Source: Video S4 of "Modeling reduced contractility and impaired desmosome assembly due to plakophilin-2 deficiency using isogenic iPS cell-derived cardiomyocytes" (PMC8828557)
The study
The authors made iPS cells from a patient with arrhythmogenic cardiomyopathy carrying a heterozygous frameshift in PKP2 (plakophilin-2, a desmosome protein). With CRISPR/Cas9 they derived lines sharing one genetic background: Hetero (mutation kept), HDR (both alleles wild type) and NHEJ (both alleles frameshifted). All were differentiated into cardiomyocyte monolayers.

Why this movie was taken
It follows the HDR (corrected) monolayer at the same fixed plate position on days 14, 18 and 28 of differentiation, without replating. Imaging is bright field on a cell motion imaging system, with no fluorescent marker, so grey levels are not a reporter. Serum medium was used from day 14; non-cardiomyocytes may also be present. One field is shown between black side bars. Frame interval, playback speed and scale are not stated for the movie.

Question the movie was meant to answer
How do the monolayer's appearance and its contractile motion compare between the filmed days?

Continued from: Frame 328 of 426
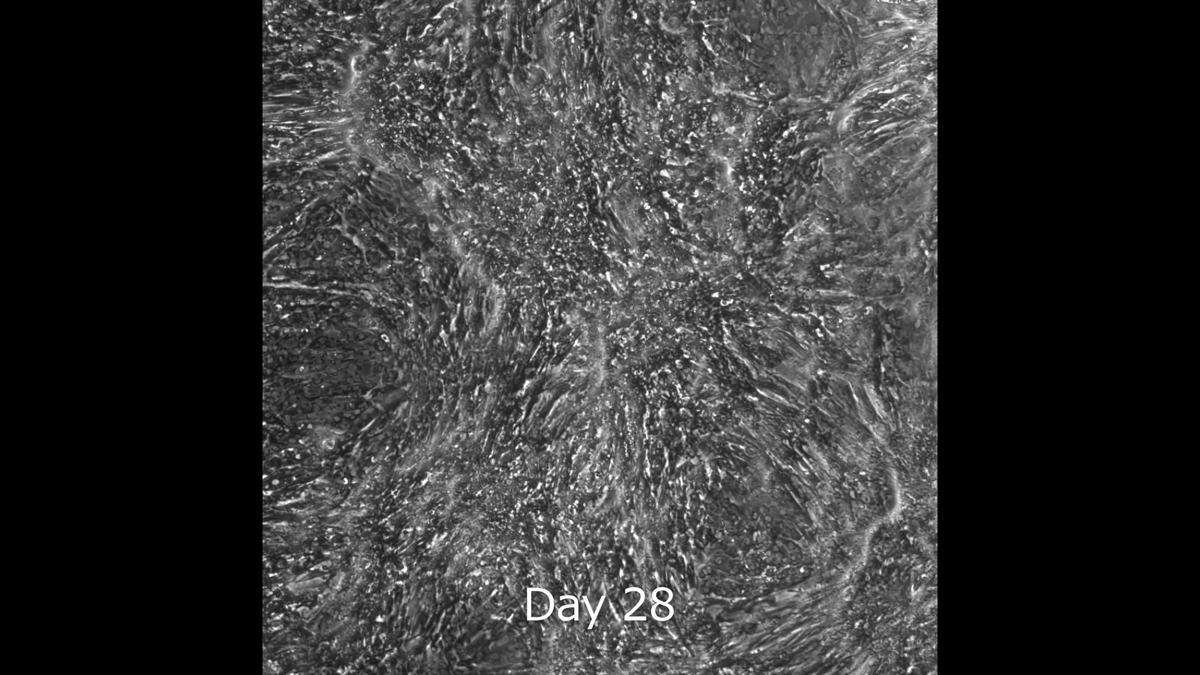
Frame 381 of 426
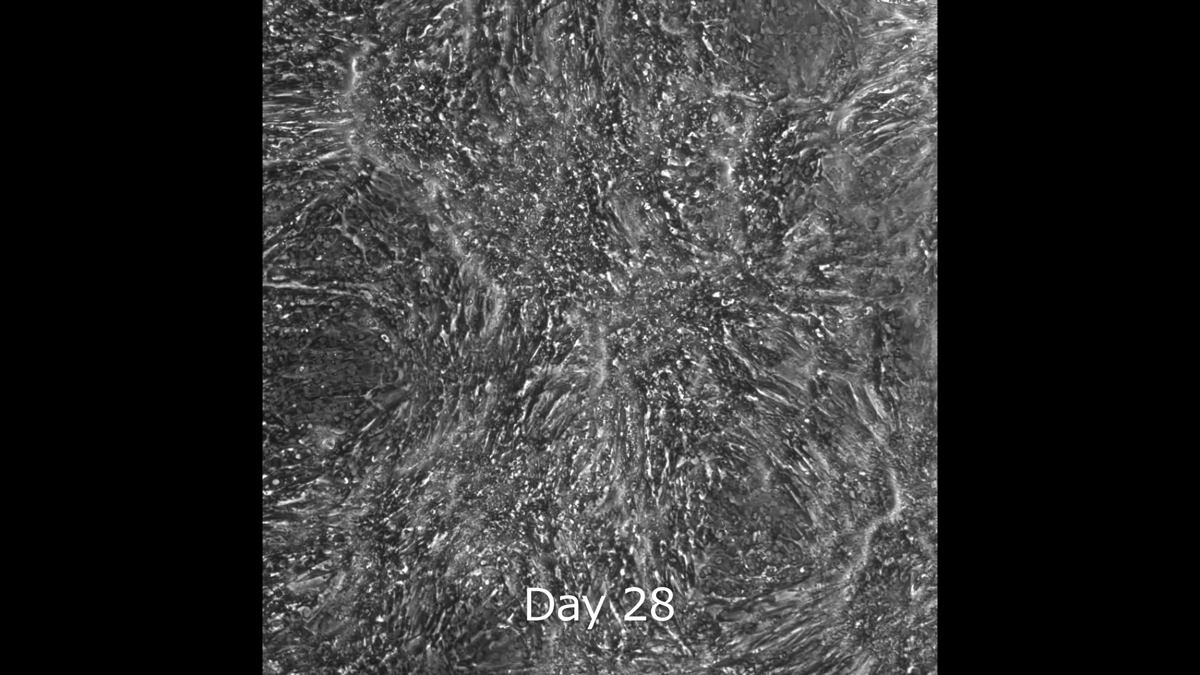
The corrected day 28 sheet contracts four more times, peaking near frames 333, 349, 364 and 380, with an even interval and steady amplitude. The refractile cells of the centre and tracts share this rhythm, each region along its own direction, and return after each beat. The strand-bearing margin moves several times less, as its predecessor did on the earlier days.

Little true rest separates the beats: after each fast stroke the tissue is still drifting back when the next begins. Slow elastic recoil, slow relaxation of the cells or regions out of step could each produce this, and motion alone cannot choose between them.

One small rounded body drifts steadily and obliquely across the strands beside the central ridge, covering about 4% of the field width here, while the cells below it only oscillate. It is probably a loose cell or fragment above the sheet, not a contracting cell. The sheet shows no lasting displacement or tear under repeated beats, but that integrity cannot be assigned to PKP2 alone.

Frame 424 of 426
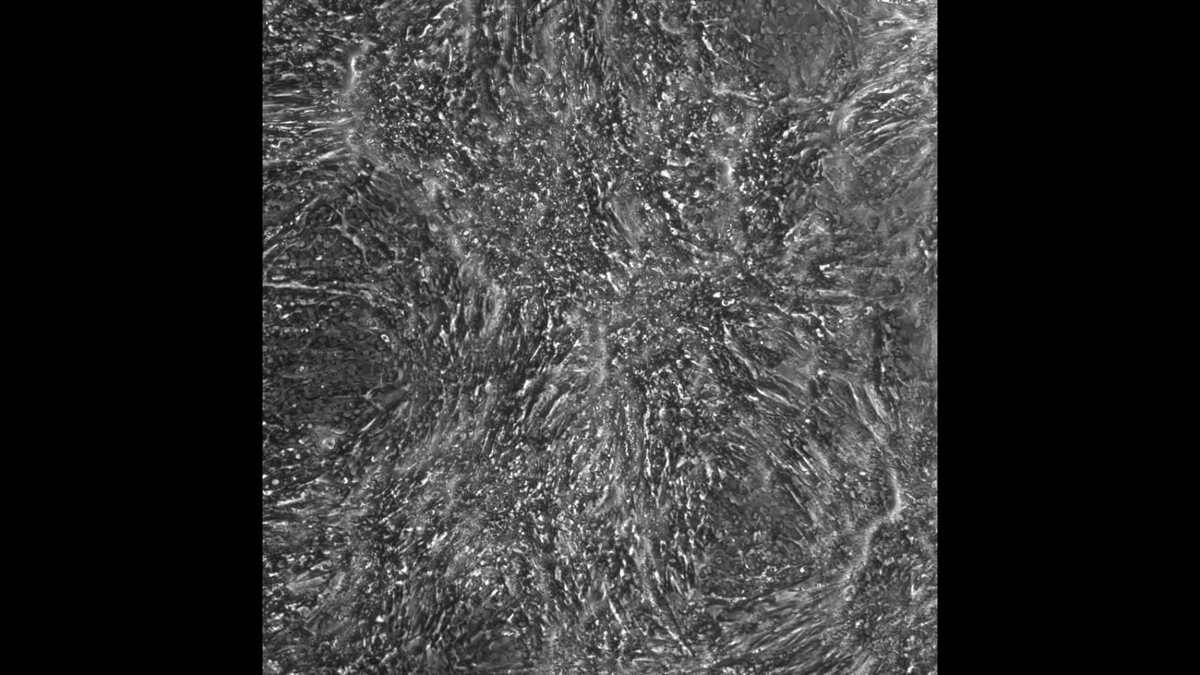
The corrected day 28 sheet is still beating when the recording ends: contractions peak near frames 395 and 410, and the last frame catches the next stroke. That is why the curved bundle and granular centre look different there. The positions at matching phases early and late in this recording agree closely, so about nine beats leave no measurable slip.

Across the three days the sheet never stopped contracting. Its beat interval shortened from about 23 frames to 16 by day 18 and stayed there, while the average excursion rose by about one sixth and then fell to about 80% of the day 14 value. Average speed, helped by the faster rhythm, ended slightly above its day 14 level. Meanwhile the cells became increasingly aligned and ridged without visibly tearing.

This fits durable, load-bearing junctions in a maturing sheet. It does not measure force, and crediting PKP2 requires the Hetero and NHEJ sheets handled in the same way.

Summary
Each beat of a human iPS-derived cardiomyocyte sheet loads its cell-cell junctions. Plakophilin-2 helps desmosomes carry that load by linking cadherins to desmoplakin and desmin filaments. This movie presumably shows the corrected (HDR) sheet, though that identity is inferred from file order.

The sheet beats regularly in all three recordings. On day 14 (frames 1 to 122) it contracts about every 23 frames, with a short rest between beats. The dense granular centre moves most and the circular patch hardly at all. On day 18 (from frame 123) it contracts about every 16 frames, with little rest, and lobes near both flanks join in strongly. On day 28 (from frame 275) it contracts about every 15.5 frames, with smaller, more evenly shared excursions.

Between recordings, cells formed curved bands and strands (day 18), then fanning tracts and pale ridges (day 28). Sustained tension, cell spreading and matrix deposition probably drove this. Cells return to their places after each beat and no tear is visible, which fits durable adhesion.

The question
The movie answers this for one position. Appearance changes from a granular sheet with a thin flank (frame 1), through bands and strands (frame 123), to strong alignment and ridges (frame 275), and the sheet remains confluent.

Contractile motion persists. If all clips play at the same rate, beating is about 1.4 times faster on day 18 than on day 14 and nearly unchanged on day 28. Average excursion per beat rises by about one sixth on day 18, then falls to about 80% of the day 14 value. Average speed rises by about 60%, then ends about 10% above day 14. Motion is therefore maintained overall, but smaller per beat at the end.

Displacement is not force: stiffer matrix, alignment and changing beat rate all alter it. In two companion movies, whose frames do not state the genotype, day 28 motion falls to about a third of its day 14 speed in one and rises in the other. Persistence alone therefore does not identify the effect of PKP2.

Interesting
1. The centre's first stroke runs toward one end of the sheet on days 14 and 18 (near frames 17 to 21 and 143 to 147), but roughly the opposite way on day 28 (near frames 282 to 288). The leading contractile site may have moved, or resistance may have been redistributed. The reversal is clear; the cause is uncertain. Simultaneous calcium or voltage mapping with motion tracking, repeated with pacing from each end, would test it.

2. Day 28 ridges are carried by the beat and keep their shape. They may be buckled tissue, matrix-rich seams or cell pile-up. I am fairly sure they are stable, but unsure what they are made of. Confocal sections stained for collagen, fibronectin, troponin T and vimentin would distinguish these.

3. The circular-patch flank, later filled with rounded outlines and strands, stays nearly motionless on all three days while neighbouring tissue beats. Its cells may be non-contractile or firmly anchored. The stillness is well supported, but cells cannot be traced across the gaps. Calcium imaging followed by staining for cardiomyocyte, epithelial and stromal markers would separate the two.

